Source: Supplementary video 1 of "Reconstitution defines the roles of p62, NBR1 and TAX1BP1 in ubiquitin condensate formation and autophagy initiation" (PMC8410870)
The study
The authors use purified proteins and human HAP1 cells to ask what each of these three receptors does in selective autophagy, the process by which cells enclose ubiquitinated material and send it to lysosomes for degradation.

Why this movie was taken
It is part of the basic description of the cell line. HAP1 cells carry GFP on endogenous p62 and mScarlet-AID (a red fluorophore plus a degradation tag) on endogenous NBR1. Only the GFP signal is described for this movie; it is shown in cyan in a single panel and reports where p62 is. The display was set so that weak GFP signal is also visible. Cells were in plain IMDM medium at 37 °C and 5% CO2, with no starvation or drug. Images were taken about every 1 s for one minute (61 frames; the printed clock runs from 00:00 to 01:00, read as min:s). No scale bar is shown.

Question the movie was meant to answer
How is p62 distributed in unstimulated living cells, and does that distribution change over one minute?

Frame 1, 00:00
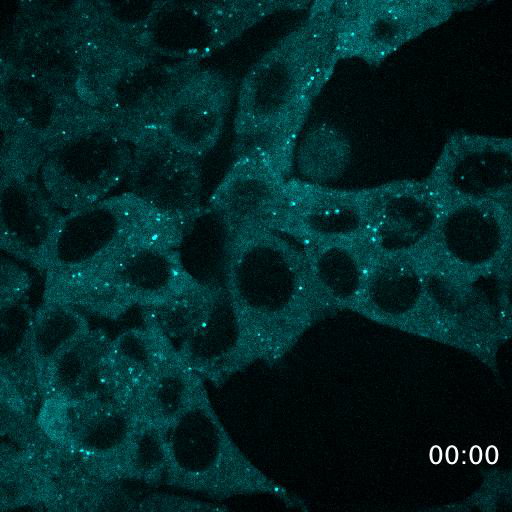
These HAP1 cells are running basal selective autophagy, and GFP on endogenous p62 shows where this cargo receptor sits. From other work, p62 forms filaments through its PB1 domain and binds ubiquitin chains through its UBA domain, so together they condense ubiquitinated proteins into clusters. NBR1 joins p62 and strengthens ubiquitin binding, TAX1BP1 helps recruit the autophagy machinery through FIP200, and LC3-family proteins tie the cargo to the growing autophagosome membrane, which later fuses with lysosomes.

In these fed, undrugged cells, much of the p62 is dispersed through the cytosol, seen as a haze that outlines mostly dark nuclei. A smaller pool is concentrated in scattered puncta, a few to a dozen or so in many cells, some lined up along cell edges or grouped near nuclei. The puncta are probably condensates or p62 within forming autophagosomes; p62 alone cannot separate these, though GFP dims in acidic lysosomes, so mature ones should be under-represented. A few spots lie within nuclear outlines and could be nuclear p62, which is known to shuttle, or cytoplasm above or below. Cells differ in haze brightness, perhaps reflecting p62 level or cell thickness. The next minute will test whether puncta move, form or disappear.

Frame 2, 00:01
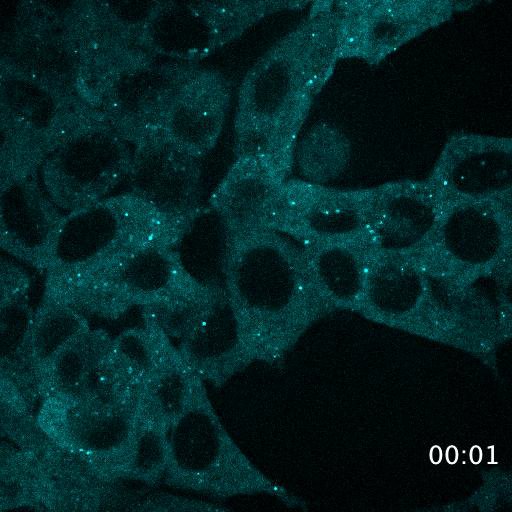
Within one second the p62 puncta separate into steady and mobile ones, while the cytosolic pool keeps its pattern. Many bright puncta stay almost in place, including those inside nuclear outlines, so they are lasting assemblies rather than chance fluctuations in soluble p62. Others have shifted slightly: the small group in the cell left of centre and the cluster beside a nucleus on the right are rearranged, and the row along the upper cell edge has fewer distinct spots. Small clusters probably jostle by diffusion or are carried on microtubules or moving membranes, but two frames cannot tell these apart.

A short line of p62 signal in one cell has faded to a faint trace. The whole field also dims by about 6% in this one step, and about a fifth of the countable puncta become too faint or too merged to count, so part of these losses probably comes from the start of imaging rather than from p62. Autophagic degradation takes minutes, so this p62 more likely moved or left the thin focal plane than was destroyed. No punctum can yet be said to have formed or dissolved.

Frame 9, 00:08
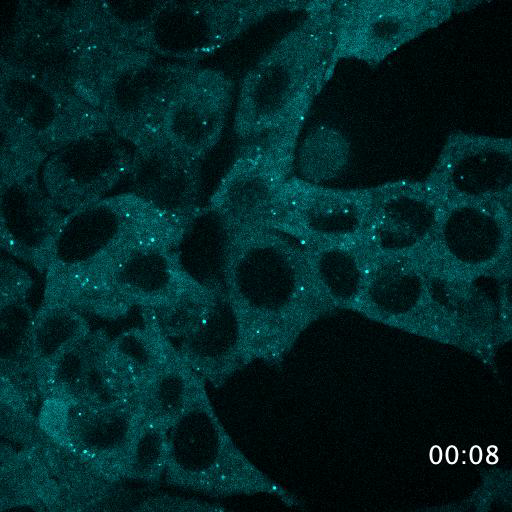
The cells are moving part of their p62 pool quickly while the rest stays put. In the tall cell bordering the large cell-free gap, a p62 punctum seems to travel along that edge in one overall direction, covering more than half a nuclear length in seven seconds, assuming the same spot is being followed. Such a run fits motor-driven transport along microtubules better than diffusion, perhaps with p62 riding on an autophagosome or other membrane, although no membrane is labelled.

In the cell left of centre, an elongated bright assembly is a single compact punctum by 00:02, then by about 00:06 several separate puncta lie where it was, so a compact spot here can be a loose group rather than one fused body. A bright punctum beside that cell's nucleus holds for about three seconds, then drops to roughly a third of its brightness by 00:08 as it slips to the nuclear rim, probably by leaving the focal plane, while a short row of puncta comes into view on the far side of that nucleus. Several other puncta, including one within a nuclear outline, barely shift, probably tethered or too large to diffuse quickly. The cytosolic haze is unchanged, so there is no sign of net condensation or dissolution.

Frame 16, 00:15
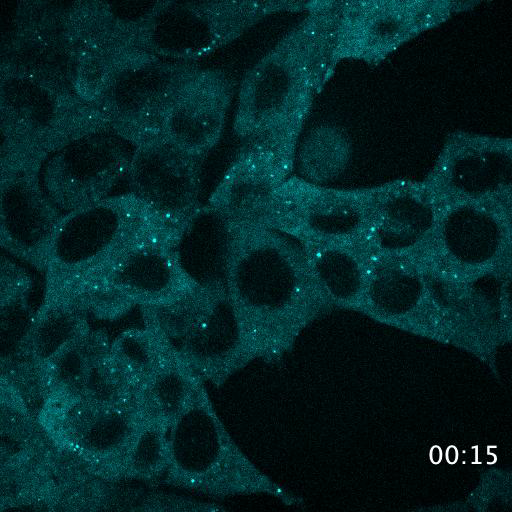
The cells keep repositioning p62 assemblies in bursts rather than smoothly. A bright punctum beside the central nucleus holds for about two seconds, shifts abruptly toward the neighbouring nucleus between 00:10 and 00:12, then creeps the same way and by 00:14 stops at that nucleus's rim. This stop, run and stop again suggests intermittent motor attachment and release from a tether, though a moving membrane could also carry it.

The punctum that had faded beside the nucleus left of centre brightens again at the rim from 00:11, which supports a move out of focus rather than loss. Around the same time, compact puncta appear in the cell below the rounded pale body and between nuclei on the right, while other spots fade. New bright puncta are no more frequent across the field at this moment than in other seconds, so these are probably separate arrivals, by transport or from another depth, rather than one shared focus shift. Condensates could also nucleate, but nothing here shows it.

Two spots at one flattened nuclear outline dim while the outline keeps its width, so they have probably moved out of the plane. The bright punctum in a lower nuclear outline scarcely moves, remaining a stable assembly. The haze persists, giving no sign of net p62 condensation.

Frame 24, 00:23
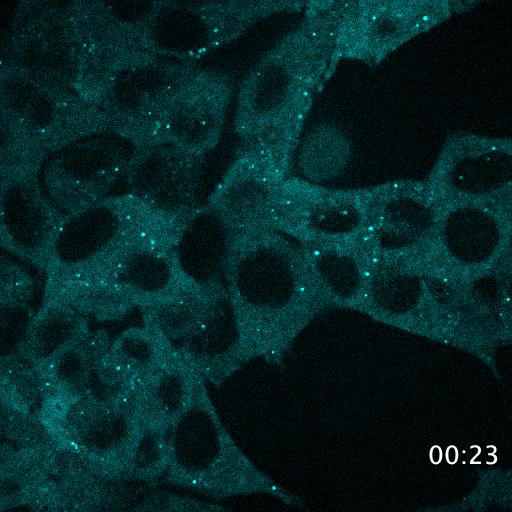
The cells bring p62 assemblies nearer to each other without joining them. In the cell left of centre, one bright punctum shifts little until 00:19, then runs toward another and covers most of its path between 00:20 and 00:22. By 00:23 the two are still about a quarter of a nuclear width apart, several times the width of a punctum, so this is an approach rather than contact. This pause and directed run again favour intermittent motor transport. Such approaches could precede condensate fusion or contact between p62-bearing membranes, but neither is seen.

Along an oblique border above, a spot appears to move down the cell edge, return, then move down again, if it is one object. Opposing motors or confined diffusion could do this. The punctum that ran to the rim of the neighbouring nucleus stays there, and another beside the central nucleus only creeps outward.

Next to the left cell's nucleus, the bright punctum slides along the nuclear rim and fades by 00:18, while two spots brighten in a flattened nuclear outline to the right. Such opposite changes suggest axial movement or focus more than p62 turnover, and the cytosolic pool keeps its pattern.

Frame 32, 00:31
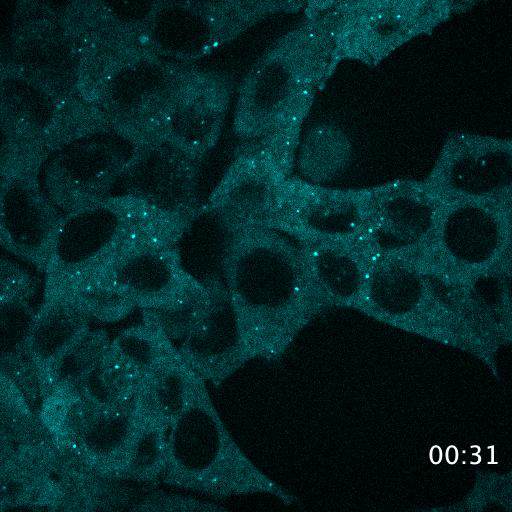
The cells shuttle one p62 assembly back and forth near another and then carry it away. In the cell left of centre, the punctum that had approached its neighbour is back about a third of a nuclear width off by 00:24, nears it again at 00:26-00:27, then moves away in steps while its partner drifts little. The two never come closer than about a quarter of a nuclear width, so this encounter says nothing about whether they can fuse. The reversals fit switching between opposing motors, or a loose tether, better than steady one-way transport.

An opportunity for contact arises between the right-hand nuclei, where two puncta draw close enough by 00:30 for their edges to meet and are still separate at 00:31. They may be attached separately to motors or membranes, or be too stiff to coalesce quickly.

In the flattened nuclear outline, one spot slides to the rim by about 00:30 and stays at it. Without crossing it, it could be nuclear p62 or cytoplasmic p62 above or below the nucleus. Its companion flickers and fades.

The punctum I called stable in the lower nuclear outline is much dimmer from 00:28, almost in place. Focus drift or axial movement is likelier than dissolution. The punctum beside the central nucleus has shifted back inward. The steady haze still argues against net condensation.

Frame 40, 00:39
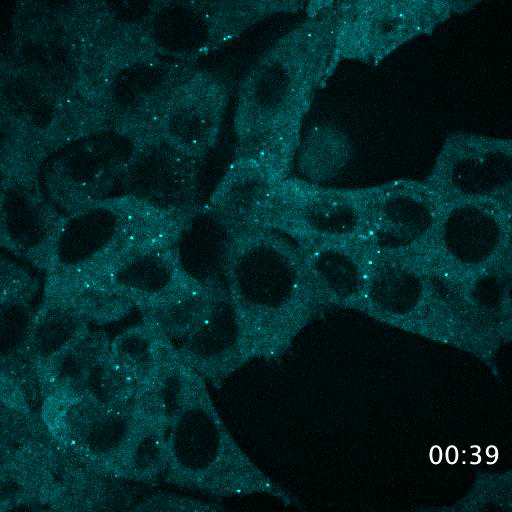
The returning signal in the lower nuclear outline supports the earlier view that assembled p62 had left focus rather than dissolved: the dimmed punctum, or one in almost the same place, recovers from 00:34 and is fully bright by 00:38. New puncta brighten in other cells at about that time, including one on an oblique cell border and one below the left cell's nucleus, so a focus shift may contribute, although transport could also bring them in.

The cells also keep regrouping p62. In the cell left of centre, two puncta barely move, while a third shifts by 00:34 and jumps about a quarter of a nuclear width by 00:35, if it is one object. At 00:39 it dims to a faint trace near its place, while a new punctum lies beside a former single one. Fading near its place argues that the newcomer is a separate arrival, probably from another depth, rather than the same punctum after a fast run. Between the right-hand nuclei, a pair that sat almost touching separates at 00:38-00:39, showing close contact for several seconds without lasting fusion. The cytosolic pool keeps its pattern.

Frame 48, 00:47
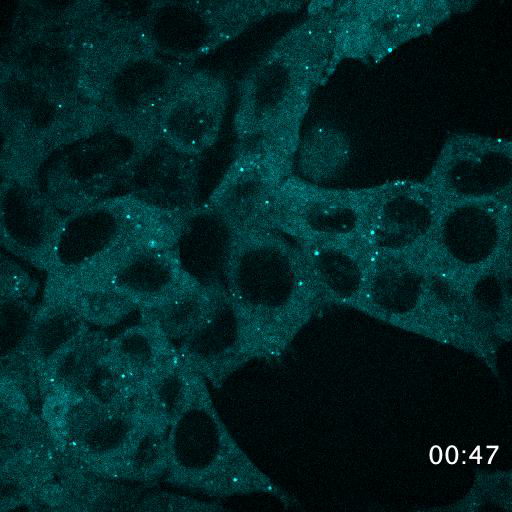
The cell left of centre keeps shifting its p62 assemblies, now more slowly. Its upper punctum stays put, while the one below drifts step by step toward a third, covering about a fifth of a nuclear width between 00:40 and 00:46. That pace suits slow transport or loosely tethered diffusion better than the earlier fast runs. They do not meet: at 00:47 the drifting one dims well short of its neighbour, which itself looks broader for that moment, so both have probably shifted in depth or been joined by fainter p62.

The returning punctum in the lower nuclear outline dims again at 00:41 and stays mostly faint. A pair in a cell below is lost by 00:42, and a bright punctum is back nearby by 00:46, so p62 assemblies probably keep crossing the focal plane. At 00:41 one of the brightest puncta in the field appears within a second at the upper cell's free edge and then stays there, possibly tethered; an abrupt arrival at full brightness fits movement into the plane better than growth of a condensate. Around 00:43, another comes into view at the elongated nucleus and moves along its rim, probably in cytoplasm. The cytosolic pool still shows no net condensation.

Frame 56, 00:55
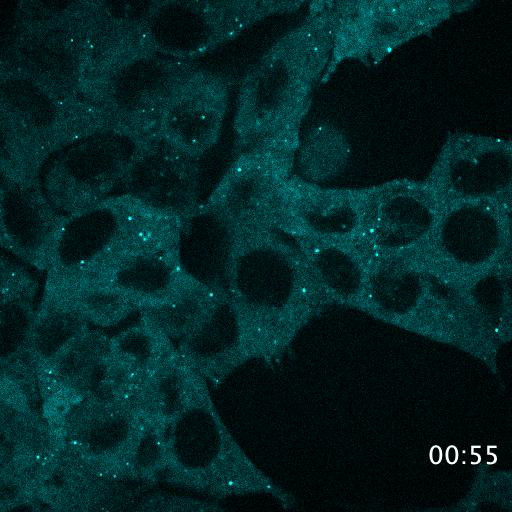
The cells gather p62 assemblies into a tight group without visible fusion. In the cell left of centre, the punctum that had dimmed is bright again at 00:48, well apart from its lower neighbour. A third punctum comes into view near the steady upper one by 00:51 and is gone by 00:55. Others draw into a tight group of about three by then, each still distinguishable at about two punctum widths. Staying separate at this distance fits assemblies too gel-like to coalesce in seconds, or separately enclosed by membranes, though neither property is measured here. In other cells, p62 bodies behave as low-liquidity gels that move and only occasionally fuse (PMC7782522).

Below that cell's nucleus, the faint punctum of the lower nuclear outline brightens at 00:48, and by 00:49 a bright one lies about a third of a nuclear width away, clear of the nucleus, where it holds still to 00:55. If it is the same one, this is another run and pause, probably motor transport followed by tethering, and it had been cytoplasmic p62 above or below the nucleus. The punctum beside the central nucleus just creeps along its rim. Two spots persist at an upper nuclear outline, while a third leaves that nucleus's rim at about 00:54 and slides into the outline, dimming. The steady cytosolic pool shows no net condensation.

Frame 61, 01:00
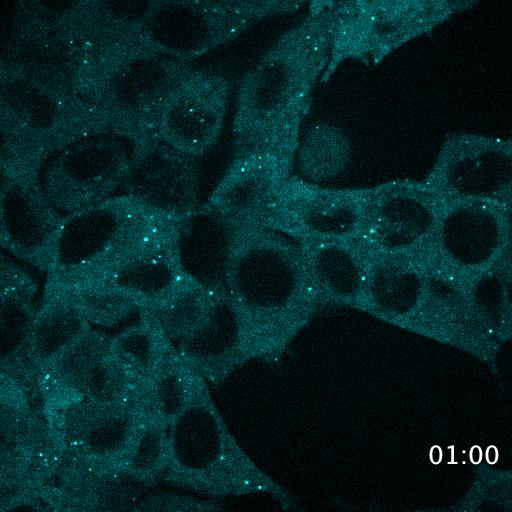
The cells end the minute still rearranging p62 assemblies within a steady overall distribution. In the cell left of centre, the tight group falls from three puncta to two at 00:56, just as a bright punctum appears between the group and the nucleus and settles at the nuclear rim; one member may have run there, though fusion or loss of focus could also explain the count. The remaining two draw into a near-continuous short streak at 00:57, then open into two bright puncta that move apart by 01:00, so this close contact did not end in merger. In the cell bordering the lower gap, two puncta approach until 00:57, then stay separate, again run and pause. Smaller puncta come into view around the steady one in the central cell, by transport or a focus change.

At the upper nuclear outline, the dim third spot slides across the outline and is bright again at the far rim by 00:59. A body that comes in from the rim and goes out to it is more easily cytoplasmic p62 passing over or under the nucleus than nuclear p62. The punctum I called possibly tethered at the upper cell's free edge is gone at 00:57, so any tether lasted about 15 seconds or it left focus.

Over this minute, basal p62 stays split between a stable cytosolic pool and mobile assemblies. Motor transport remains likely but untested, and one minute is too short to show autophagic turnover.

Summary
These fed HAP1 cells keep endogenous p62 in two pools: a dispersed cytosolic pool and a smaller set of bright assemblies. In other work, p62 filaments bind ubiquitin chains and condense cargo, NBR1 strengthens this, and TAX1BP1 recruits FIP200 so that an autophagosome can form. In untreated HAP1 cells p62 and NBR1 puncta overlap, whereas TAX1BP1 is not a constitutive part of them (PMC11611905), so many basal puncta may be condensates still collecting cargo. Only p62 is seen here, so p62 on forming autophagosomes cannot be excluded.

The cytosolic pool kept its pattern and, after a 6% drop in the first second, stayed within about 5% to 01:00, while assemblies moved within seconds. One seemed to run along a cell edge by 00:08, and others paused and then ran (00:10–00:12, 00:20–00:22), probably carried by motors on microtubules. Assemblies came almost into contact between the right-hand nuclei (00:30–00:37) and in the cell left of centre (00:54–00:58) and then separated, with no clear merger. Puncta that faded and returned, such as the one in the lower nuclear outline (dim from 00:28, bright by 00:38, dim again at 00:41), probably crossed the focal plane. No formation, dissolution or degradation could be established.

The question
The movie answers it partly. It shows clearly that unstimulated cells hold p62 as a cytosolic haze, weaker over most nuclei, plus scattered puncta that vary in number between cells (00:00, 00:31, 01:00). The overall pattern is stable over one minute, with the number of bright puncta in the plane level after the first second, but individual puncta change position within seconds (00:00 against 00:08; 00:19–00:31).

It does not show whether p62 exchanges between the pools, because a steady haze could hide balanced exchange. Nor can it count true gains and losses of puncta, since in one thin plane, movement in depth and slight focus changes make assemblies appear and vanish.

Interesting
1. Assemblies stay one and a half to two punctum widths apart for seconds without lasting fusion (00:30–00:39, 00:54–01:00). They could be gel-like, as p62 bodies are in other cells, where they fuse only occasionally (PMC7782522), or separately enclosed by membrane. I am fairly sure of the separations, but unsure of the cause. FRAP of single puncta, with an LC3 or membrane marker and faster volume imaging, would test this.

2. Spots persist or recur within or at the rim of one upper nuclear outline. Nuclear p62 condensates are known and are thought to serve protein quality control (PMC12751070). Here, though, one spot slid in from the rim at about 00:54 and reached the far rim by 00:59, and the spot of the lower nuclear outline seems to leave it at 00:49, so at least some are probably cytoplasm above or below the nucleus. Confidence is moderate for those two and low for the rest. Optical stacks with a DNA or lamina marker, then blocking nuclear export, would separate these.

3. A rounded body at the large gap holds diffuse p62 with no clear dark nucleus throughout, and a small punctum sits near its edge in most of the second half. It could be a bleb, a cell slice above its nucleus, or a mitotic cell whose p62 mixes after envelope breakdown. I am sure of the diffuse signal and the punctum only. A DNA stain, a membrane dye and longer imaging would identify it.

